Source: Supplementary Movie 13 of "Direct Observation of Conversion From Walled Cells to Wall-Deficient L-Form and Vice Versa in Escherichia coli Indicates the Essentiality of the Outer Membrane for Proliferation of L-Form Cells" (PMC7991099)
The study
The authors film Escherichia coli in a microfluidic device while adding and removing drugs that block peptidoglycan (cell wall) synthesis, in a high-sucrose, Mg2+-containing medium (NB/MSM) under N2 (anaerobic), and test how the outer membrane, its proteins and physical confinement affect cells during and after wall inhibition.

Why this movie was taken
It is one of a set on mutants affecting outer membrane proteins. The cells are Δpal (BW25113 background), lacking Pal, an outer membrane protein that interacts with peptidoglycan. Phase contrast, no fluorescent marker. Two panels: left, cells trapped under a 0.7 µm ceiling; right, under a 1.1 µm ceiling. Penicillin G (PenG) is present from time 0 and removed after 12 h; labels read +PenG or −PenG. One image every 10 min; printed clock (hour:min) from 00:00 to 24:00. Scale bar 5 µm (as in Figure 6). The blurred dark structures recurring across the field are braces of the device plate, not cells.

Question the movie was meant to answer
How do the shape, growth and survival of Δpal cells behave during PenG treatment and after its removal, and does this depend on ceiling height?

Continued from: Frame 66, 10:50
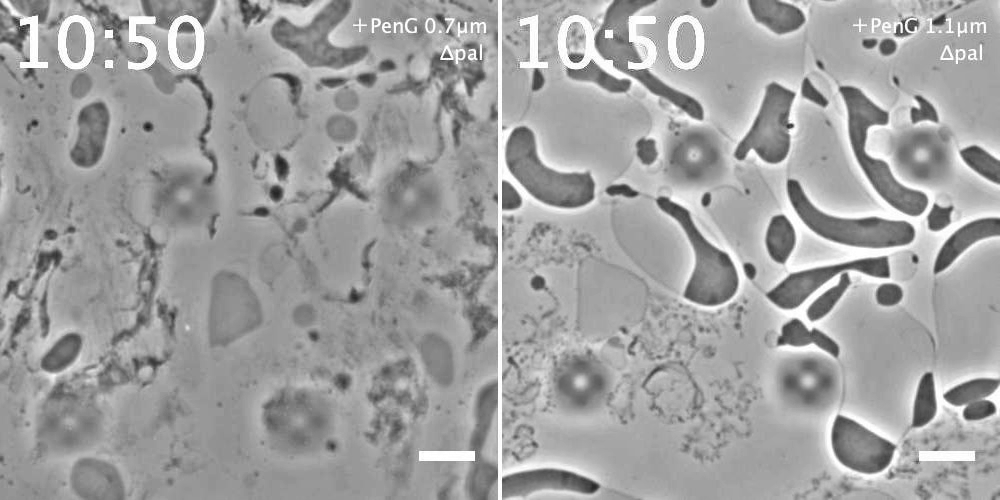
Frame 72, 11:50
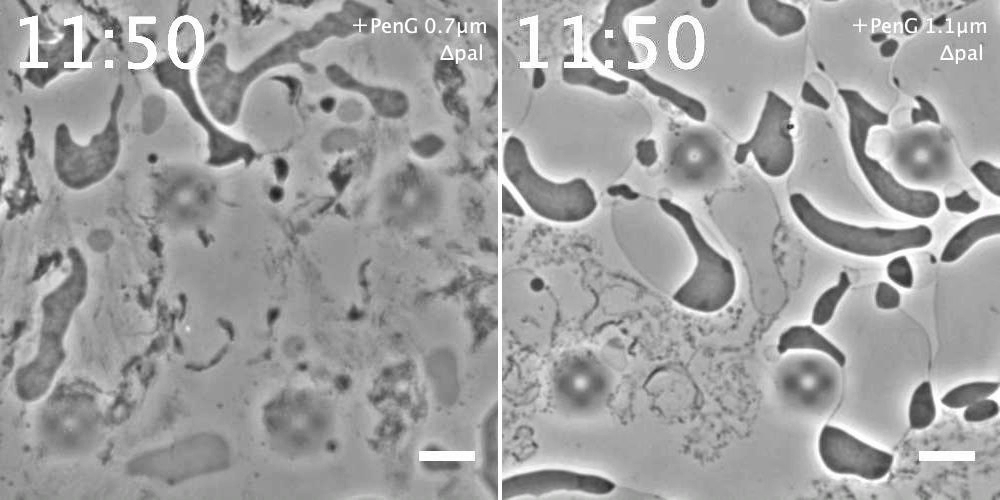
Nearly twelve hours in penicillin have not ended growth under 0.7 µm. The mottled cell lengthened from about 6 to 15 µm at almost constant width, doubling its footprint in an hour, evidence of added cytoplasm without normal wall synthesis. A large branched cell extended its arms, and one had separated as a club by 11:50, again without a visible septum. A horned cell and a dark strip entered from above, so they are not new products here. The pale fan became a tube, then a triangle, then a low sheet, but gained little area: it is probably deforming rather than growing.

Under 1.1 µm, the wedge-shaped cell split by 11:10. Its larger product rounded, then lysed between 11:30 and 11:40 together with the neighbouring oval, while the smaller product survived. An older empty sac collapsed in that interval too, suggesting shared mechanical stress or linked envelopes. On the lower brace, a body long divided by a deep notch smoothed into one by 11:50, so constrictions made without a wall can reverse. Most crescents persisted.

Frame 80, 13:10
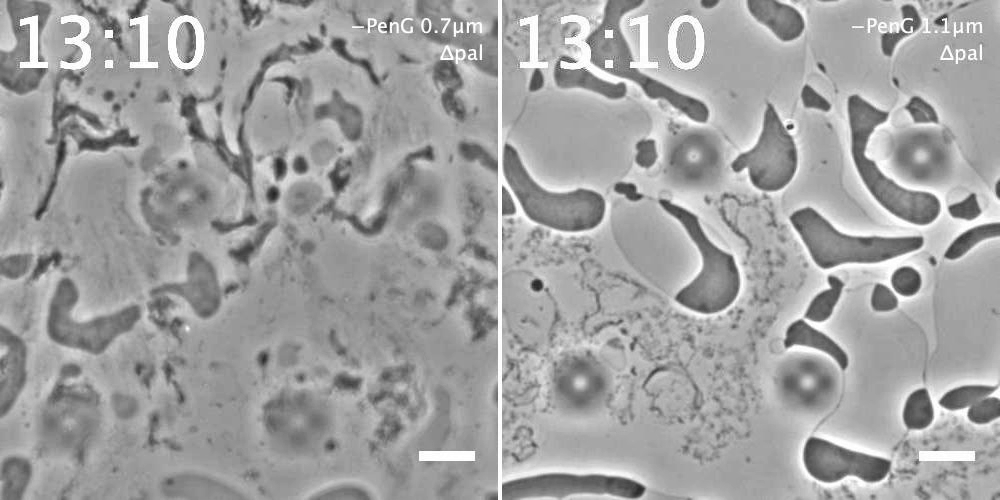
Removing penicillin has not yet restored wall-controlled shape: an hour into washout, no cell has visibly returned to rod growth. That fits penicillin's covalent binding, since cells probably need fresh penicillin-binding proteins and must rebuild a wall with little template.

Under 0.7 µm, the horned cell shed a horn tip as a small oval by 12:00, then opened into an arc about 25 µm long by 12:40. Its sustained width implies growth as well as spreading. By 12:50 both ends had come away, one as a thin arm beside the upper brace; that arm looked irregular by 13:10, its fate unclear. By 13:10 the thinned waist had parted too, leaving two smooth pieces. Septum-free fission therefore outlasts the drug. The large branched cell had lysed by 12:20, soon after the switch. The released club split by 12:20; one half turned ragged by 12:40, while the other stayed smooth. Washout thus brings no immediate rescue, but some fission products escape.

Under 1.1 µm, most crescents persisted. One swelled at one end, an angular fragment condensed, then rounded into a sphere by 12:30, and an empty sac collapsed by 13:00.

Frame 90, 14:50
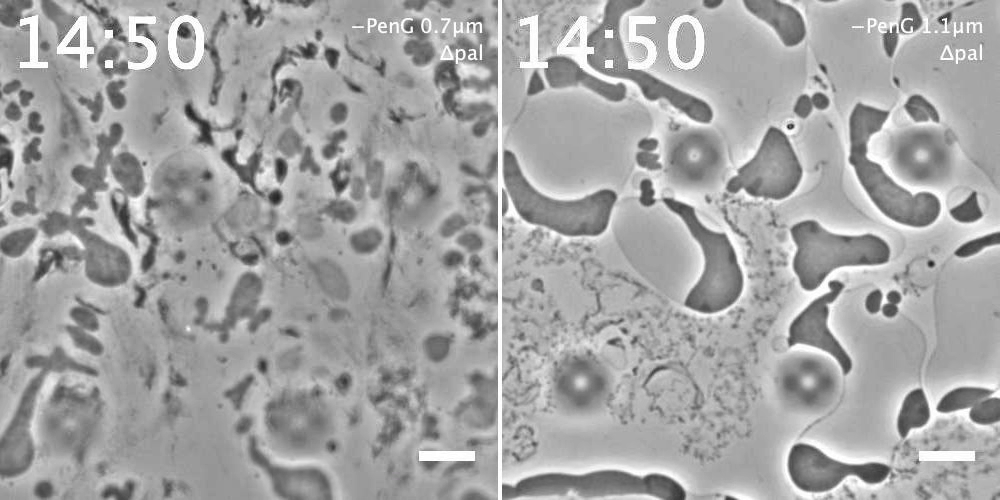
About 1.5-3 h after penicillin removal, many 0.7 µm cells have probably rebuilt working division machinery. The V-shaped cell first split by 13:40, much as under the drug, but its left product turned knobbly by 14:00 and by 14:50 had pinched into a stack of short bodies. The surviving half of the club became about four bodies by 14:00, the broad cell beside the upper strip constricted at many sites, and the arm by the upper brace grew on, lobed. Repeated, cell-sized furrows that persist suggest FtsZ rings with new septal wall, probably serving many chromosomes. In fosfomycin-induced E. coli L-forms, FtsZ rings assemble but mostly fail to constrict until septal wall synthesis resumes (PMC11589767). Membrane-driven fission could still contribute, and rod shape has not returned.

Under 1.1 µm, small cells recover first: the one beside the dark sphere became two bodies by 14:20 and three by 14:50, while the sphere itself lysed by 13:20. Above the lower brace, two pieces on one sac merged between 14:10 and 14:20: the gap between them vanished and one flask-shaped cell remained. Their inner membranes probably fused inside a shared outer membrane, so wall-deficient cytoplasms can rejoin as well as split. Most large crescents have not divided, perhaps because their width is harder to constrict.

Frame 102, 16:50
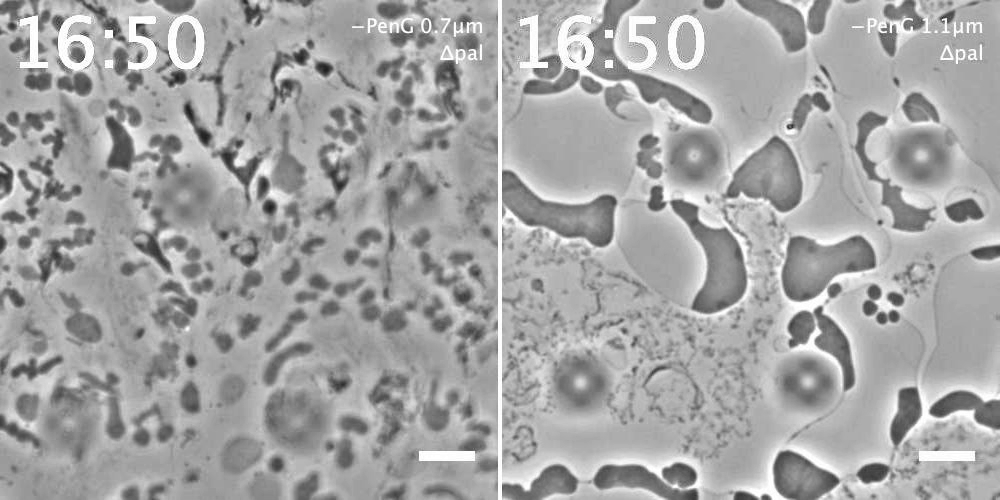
Under 0.7 µm, the recovering cells are now multiplying as small bodies. Bilobed pairs, clusters and short chains about 1-2 µm wide fill much of the field, although drift prevents a strict count. In other E. coli L-forms, septal wall synthesis alone turns irregular cells into uniform ovals (PMC11589767), so ovals before rods suggest that division is recovering ahead of elongation. Incomplete separation could reflect loss of Pal, because Tol-Pal promotes cleavage of septal peptidoglycan (PMC7391070), but recovering cells in the study's presumed wild-type movie chain too. Recovery is uneven: the large club became a forked sac by 15:30, while its chain-like arm had largely separated.

Under 1.1 µm, large cells are beginning to divide. The lower-edge cell split by 15:20, the flask-shaped cell below the lower brace lost its neck as a small oval, and the merged cell above that brace notched by 15:50, then shed a knobbly piece. The right-hand crescent cut two furrows by 15:40, but both had opened by 15:50 and smoothed out by about 16:10; pale bays, probably swollen periplasm, scalloped it at 16:30. Unfinished furrows can therefore fail, perhaps because their wall was weak or the membrane gave way. Several broad cells remain undivided, consistent with width slowing recovery.

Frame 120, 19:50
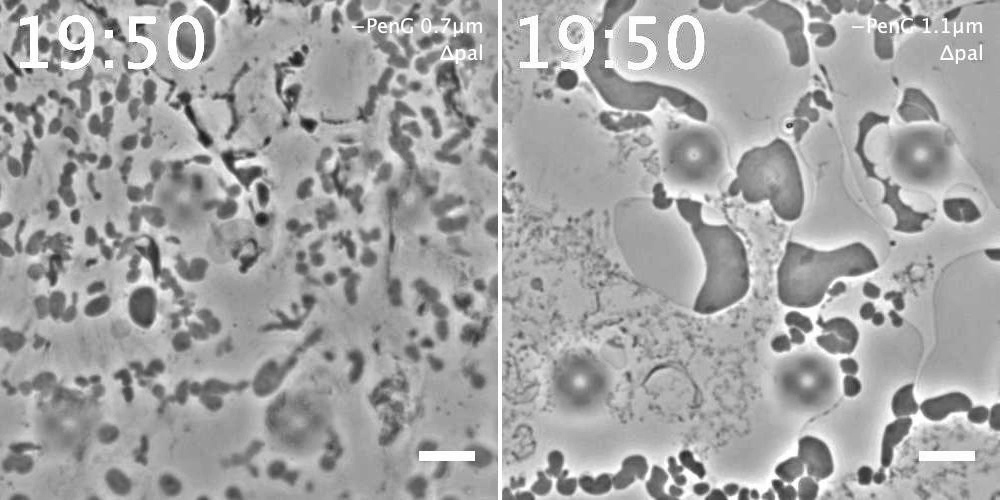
Under 1.1 µm, division is now reaching the broad cells that had lagged. The lower-edge cells became a chain of lobes about 1-2 µm wide by 18:50, the cell above the lower brace split stepwise into small bodies, and the cell below that brace was clearly notched by 18:00, then separated into unequal pieces. The wide cell below the upper brace, shallowly notched along its lower margin since before 17:00, began to deepen that indentation only after about 19:00. These local, persistent cuts suggest that septal synthesis can partition a wide cell from its margins, although membrane-driven fission may contribute. The main crescent and the broad T-shaped cell beside it still have not divided, and the scalloped cell's pale bays persist without separating it, supporting periplasmic swelling.

Recovery remains unsafe: the lobed cluster beside the upper brace had broken down by 17:20, the large left cell lysed by 17:30 as the neighbouring sac disappeared, and small cells at that sac's upper edge had condensed by 17:40.

Under 0.7 µm, small ovals, pairs and chains dominate, but regular rods remain rare. One broad dark cell changed from slab to block to oval while drifting, without dividing, so its wall probably remains too weak to fix its shape.

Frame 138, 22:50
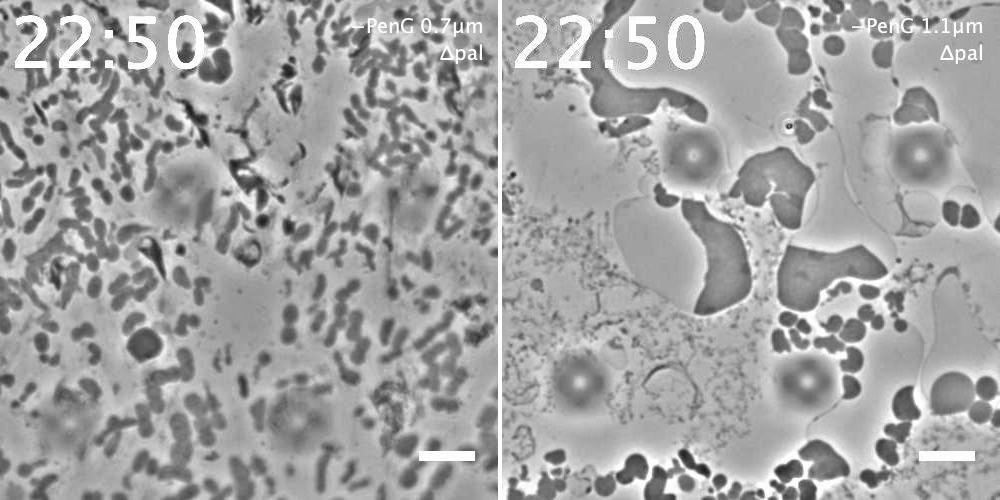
Under 0.7 µm, recovering cells are regaining more of the rod programme, nearly 11 hours after penicillin removal. Many are now short, even-width rods or constricted pairs, especially in the crowded upper regions, and the typical small body is somewhat more elongated than three hours earlier (length-to-width about 2.1 against 1.8). Elongation machinery therefore probably guides wall synthesis again alongside septation. Chains and lobed cells persist, consistent with slow septal cleavage without Pal but not specific to this mutant. The broad dark cell only rounded, then became angular by 22:50, so repair is not universal.

Under 1.1 µm, the wide cell below the upper brace deepened its notch into a branched cleft by 22:50, probably through marginal septal synthesis, but its lobes remain joined. The cell beside the right brace became two bodies by 22:20. The scalloped cell instead lost its dark cytoplasm between 20:20 and 20:50, leaving membrane outlines. A lower-right slab rounded by 21:50, shortly after the neighbouring sac shrank, so its wall probably cannot hold shape without outside constraint. The main crescent and T-shaped cell survive undivided, showing that survival and recovery are separable.

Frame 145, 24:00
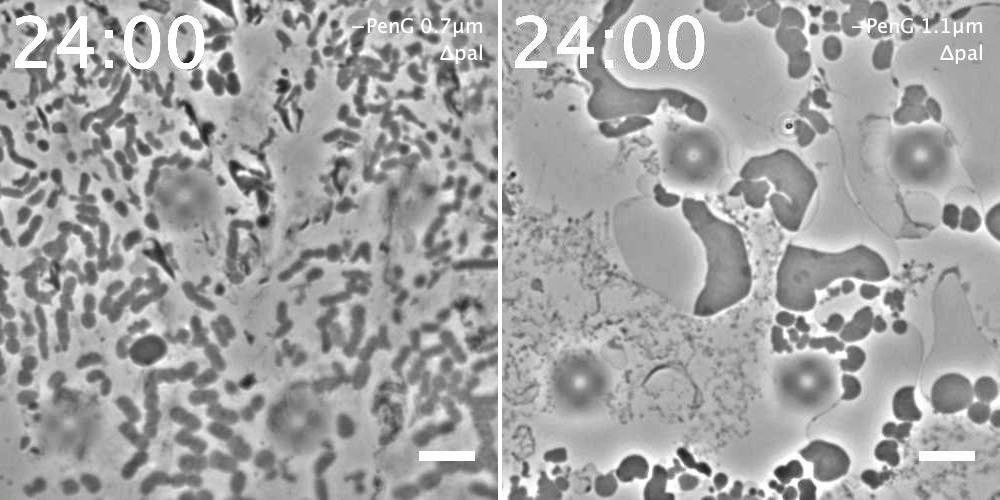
Twelve hours after penicillin removal, Δpal cells under 0.7 µm have largely regained a proliferative, wall-guided form. Rods and chains of fairly even width, about 1-1.5 µm, now fill much of the formerly open lane, through growth and drift together. Daughters often stay joined end to end. Slow cleavage of septal peptidoglycan without Tol-Pal (PMC7391070) could cause this, but recovering cells in the study's presumed wild-type movie also chain. The broad dark cell changed from angular to oval by 23:40, still undivided.

Under 1.1 µm, recovery remains local and slow. The wide cell below the upper brace extended its cleft, leaving small lobes beside a C-shaped body, though connections may persist. The cell above the right brace, crossed by a narrow slit for hours, branched that slit and set off a separate lobe by 23:40. The main crescent barely changed.

Pal is therefore dispensable for survival in penicillin and for renewed division. In these two fields, the low ceiling favoured branching and fission, probably yielding narrower cells that repair their walls more readily.

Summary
Δpal cells began as rods and constricted chains whose peptidoglycan set their shape. Under PenG they lengthened, bulged by about 00:50 and kept growing as the periplasm swelled into pale sacs beside the cytoplasm. High sucrose and Mg2+ probably limited lysis. Under 0.7 µm the cells spread into sheets by 03:20, then became branched tubes from about 03:40-04:00 while still gaining footprint. These repeatedly pinched apart without a visible septum, and the pieces often recoiled and broadened, as expected of membrane-bounded bodies lacking a stiff wall. Many large bodies later lysed. Under 1.1 µm most cells became crescents around pale sacs, with less elongation but also fission and lysis.

PenG removal at 12:00 did not restore shape at once. Persistent small furrows appeared under 0.7 µm by about 13:30-14:50, probably reflecting renewed septal wall synthesis, and short rods and chains were common by 22:50. Under 1.1 µm small cells divided first, broad cells were cut into lobes at their margins later, one broad cell's furrows reopened at 15:50, and some cells never divided.

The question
The movie answers partly. Δpal cells survive and grow without normal wall synthesis, and descendants or fragments resume division after washout, so Pal is not essential for either. Ceiling height goes with different outcomes: at 05:10 there are branched tubes under 0.7 µm and mostly crescents with large periplasmic sacs under 1.1 µm. At 08:00 and 13:10 lysis remains are obvious under both. At 24:00 short rods and chains fill the 0.7 µm field, while undivided large cells persist beside lobed clusters under 1.1 µm. Survival rates cannot be compared, because cells drift and only one field per height is shown. The study's wild-type and presumed wild-type PenG movies show similar tubes under 0.7 µm and crescents around sacs under 1.1 µm; the one that follows recovery also ends with short, partly chained cells under 0.7 µm and undivided large cells under 1.1 µm. No feature here, including chaining, is therefore clearly due to loss of Pal.

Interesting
First, several cytoplasmic pieces lay around one pale sac (05:10), and two such pieces lysed in turn. The inner membrane may divide independently of the outer one. Two pieces lining one 1.1 µm sac later merged between 14:10 and 14:20, so this partition is reversible. I am fairly confident, although thin bridges could remain. Inner- and outer-membrane markers, with photobleaching of cytoplasmic GFP, would test this.

Second, small cells divided before broad ones under 1.1 µm, and the main crescent survived undivided to 24:00. Width may limit FtsZ-ring closure, or such cells may lack growth capacity or working wall enzymes; the reopened furrows show that starting a cut is not enough. Confidence in the pattern is moderate, and in the cause low. Imaging FtsZ and fluorescent D-amino acids in cells sorted by width, at one ceiling height, would separate these.

Third, several 0.7 µm branched bodies turned granular almost together near 05:40 and 08:40, while some detached pieces survived. Fission may save cytoplasm by isolating failure. Confidence is low, since flow or shared stress could synchronise deaths. Puncturing one branch by laser while imaging a membrane-potential dye would show whether damage spreads only through connected cytoplasm.

